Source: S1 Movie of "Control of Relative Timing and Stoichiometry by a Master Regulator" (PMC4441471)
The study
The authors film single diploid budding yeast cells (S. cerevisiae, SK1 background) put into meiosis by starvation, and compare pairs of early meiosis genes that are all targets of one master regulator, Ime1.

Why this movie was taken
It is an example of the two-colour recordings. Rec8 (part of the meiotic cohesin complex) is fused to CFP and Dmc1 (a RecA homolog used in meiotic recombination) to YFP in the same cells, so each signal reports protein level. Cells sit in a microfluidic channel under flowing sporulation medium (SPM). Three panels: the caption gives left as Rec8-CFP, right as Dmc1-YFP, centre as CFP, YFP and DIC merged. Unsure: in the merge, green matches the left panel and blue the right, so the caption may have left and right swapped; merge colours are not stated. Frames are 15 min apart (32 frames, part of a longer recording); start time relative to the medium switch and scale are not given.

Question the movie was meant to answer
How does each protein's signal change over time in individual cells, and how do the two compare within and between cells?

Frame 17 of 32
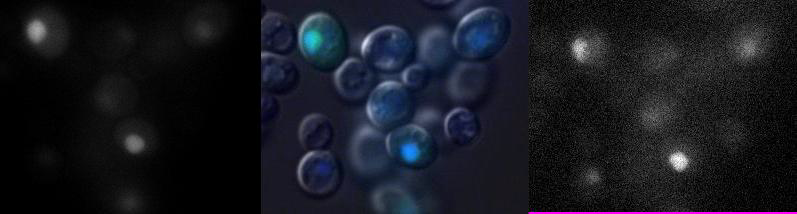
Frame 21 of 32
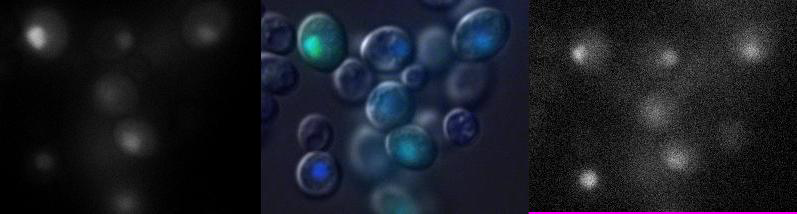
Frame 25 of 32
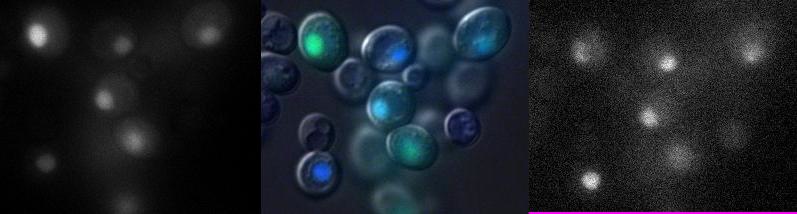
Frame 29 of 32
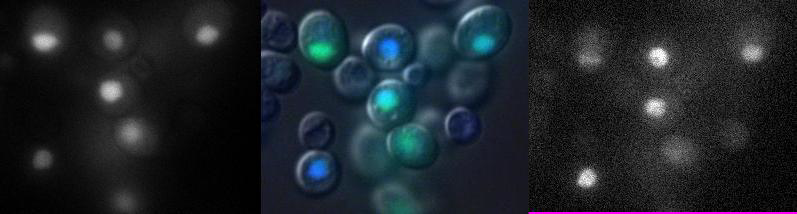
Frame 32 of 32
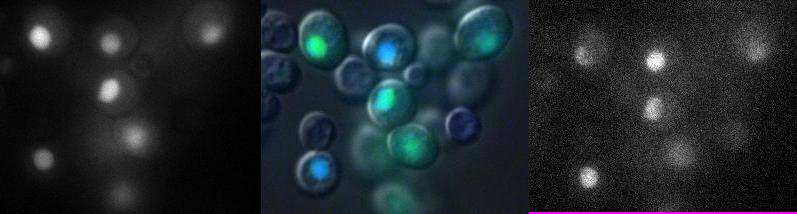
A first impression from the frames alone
Rec8 changes from a filled spot to a notched or curved patch with a gap, while Dmc1 in the same nucleus stays smooth. Seen: in the leader the provisional Rec8 spot becomes C-shaped with a dark gap at frame 22. The central cell repeats this about 2 h later, just after its own Dmc1 becomes bright. Dmc1 stays a filled round or oval body in the same frames, so defocus alone is a poor explanation. Established: Rec8 lies on chromosome axes, and yeast rDNA and nucleolus form a separate domain at the nuclear edge. Inference: the gap is the nucleolus or a nucleoplasmic void exposed as prophase chromosomes condense. If so, ordinary widefield Rec8 texture could serve as a live stage marker, reached by each cell on its own clock and close to a given Dmc1 level. The smooth Dmc1 implies that most of it is nucleoplasmic rather than in foci. Noise and the small nucleus limit confidence.

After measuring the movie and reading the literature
Rec8 fills only part of one meiotic nucleus
In one of five measured yeast nuclei, the chromosome protein Rec8 lastingly leaves part of the nucleus nearly empty while the recombination protein Dmc1 fills that part, but this began before the reported frame and does not work as a stage clock.

Two limits come first. The movie has one focal plane and no nucleolar or DNA marker, so what fills the gap cannot be tested. And the stage-marker idea, which could be tested, failed.

Rec8 is part of meiotic cohesin on chromosomes; Dmc1 is a recombinase that may be bound or free. A mismatch in one nucleus would mean that chromosomes do not fill it evenly. The noisy right panel is taken as Rec8, because it rises first and is blue in the merge, as in Fig 1b.

The mismatch is real and sustained in one of five measured nuclei, the leader. At frame 22 the deepest interior Rec8 is 16% of peak where Dmc1 is 77%; at frame 24, 27% against 81%. Under the least favourable registration these values remain far below a null with Dmc1's shape and measured CFP noise. The merge's own channel offset gives the same lopsidedness in 16 of 17 frames. Blur does not explain it.

The test gave no false positives on simulated filled nuclei and found a planted 70% notch in 90-99% of trials, but a 40% notch in only 10-40%. So the complete absence of hits in top (0 of 13 frames) and late (0 of 16) speaks against a deep side-on notch there, though not a shallow one. The central cell passes once, at frame 32, with milder deficits from 27 and none at the cited frame 30. The far cell passes once, at 28, not at the cited 26 or 31.

The reported change at frame 22 is not a transition: five of six leader frames from 16 to 21 already pass. The simpler area measure is low still earlier, but it is also somewhat low in other cells, so it is only support. Nor does the deficit follow Dmc1 level: 60 or less in the leader, about 120 in the central cell, absent at 111 in top.

For the leader, the best explanation is a chromosome-poor domain within a diffuse Dmc1 pool. The nucleolus is a candidate, being devoid of synaptonemal complex, but it should exist in every nucleus. Chromosomes gathered by prophase motion are a nearly equal rival, and motion between exposures may explain the single frames.

All four main figures were opened; S1-S3 were not available. The paper averages the fifteen brightest pixels and shows no nuclear texture. The nearest opened paper films Rec8 beside a nucleolar marker (PMC12841278). What remains new is one Rec8-poor, Dmc1-filled area in one cell: modest, and expected from known nuclear organisation.

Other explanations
(Not exclusive; probabilities for the leader unless stated.)
(1) Chromosomes gathered to one side or on the envelope, leaving nucleoplasm, not nucleolus, 0.3. For: telomere-led motion and nuclear deformation are published; leader nuclear shape varies (f29). Against: the emptier side is mostly constant. No test here separates it from the nucleolus.
(2) Motion or refocus between CFP and YFP exposures, or misregistration, 0.1. For: could distort single frames such as far f28. Against: leader effect persists from f16 to f32 under two offsets.
(3) CFP noise: leader under 0.05; the single hits and the cited central f30 and far f26/f31 about 0.5. For: those cited frames do not pass strictly. Against in the leader: 0 false positives.
(4) Regional Rec8 release in late prophase, 0.1. For: release without cleavage is known and leader Rec8 falls from about 120 to 65-115. Against: asymmetry precedes the fall; bleaching not measured.
(5) Dmc1 smooth only through blurrier optics, 0.1. For: out-of-focus light is present. Against: nearly equal edges.

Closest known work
Nearest, PMC12841278 (opened, passages): live SK1 prophase cells with Rec8-GFP and Cdc14-mCherry in the nucleolar region. Same: live Rec8 beside a nucleolar territory. Different: it scores nucleolar splitting; no Dmc1 fluorescence and no Rec8 notch in the passages read. Left as new: only a Rec8-poor, Dmc1-filled area in one live nucleus.
PMC7332104 (opened, passages): meiotic nucleolus devoid of synaptonemal complex; spreads and ChIP, not live Rec8.
PMC9939684 (opened, passages): live Zip1-GFP, nuclei outlined by the diffuse signal with SCs inside; other protein.
PMC8656277 (opened, passages): telomere motion and nuclear deformation; no Rec8 passage found.
PMC13214519 (opened, passages): live Rec8-FRB-GFP intensity and FRAP.
PMC2994640 (opened, passages): live Rec8-GFP, timing of loss.
PMC6317811 (opened, passages): Rec8 release in late prophase, spreads.
PMC6711709 (opened, passages): nucleolus and chromatin, mainly meiosis II.
Searches found no live Rec8/Dmc1 texture comparison; full texts and paywalled work were not searched.

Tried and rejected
Affine-fit residual: high z in filled nuclei too, so not specific; replaced. Mask occupancy: late, far and top also fall below null, so used only as support. Stage marker by Dmc1 level and onset at f22: rejected. Channel blur: rejected for the leader. Early cell not scored: both channels halve and the edge softens at f18-19, so focus and stage change cannot be separated. Not run because the data are missing: z-stack, nucleolar or histone marker, bleaching control, other movies.

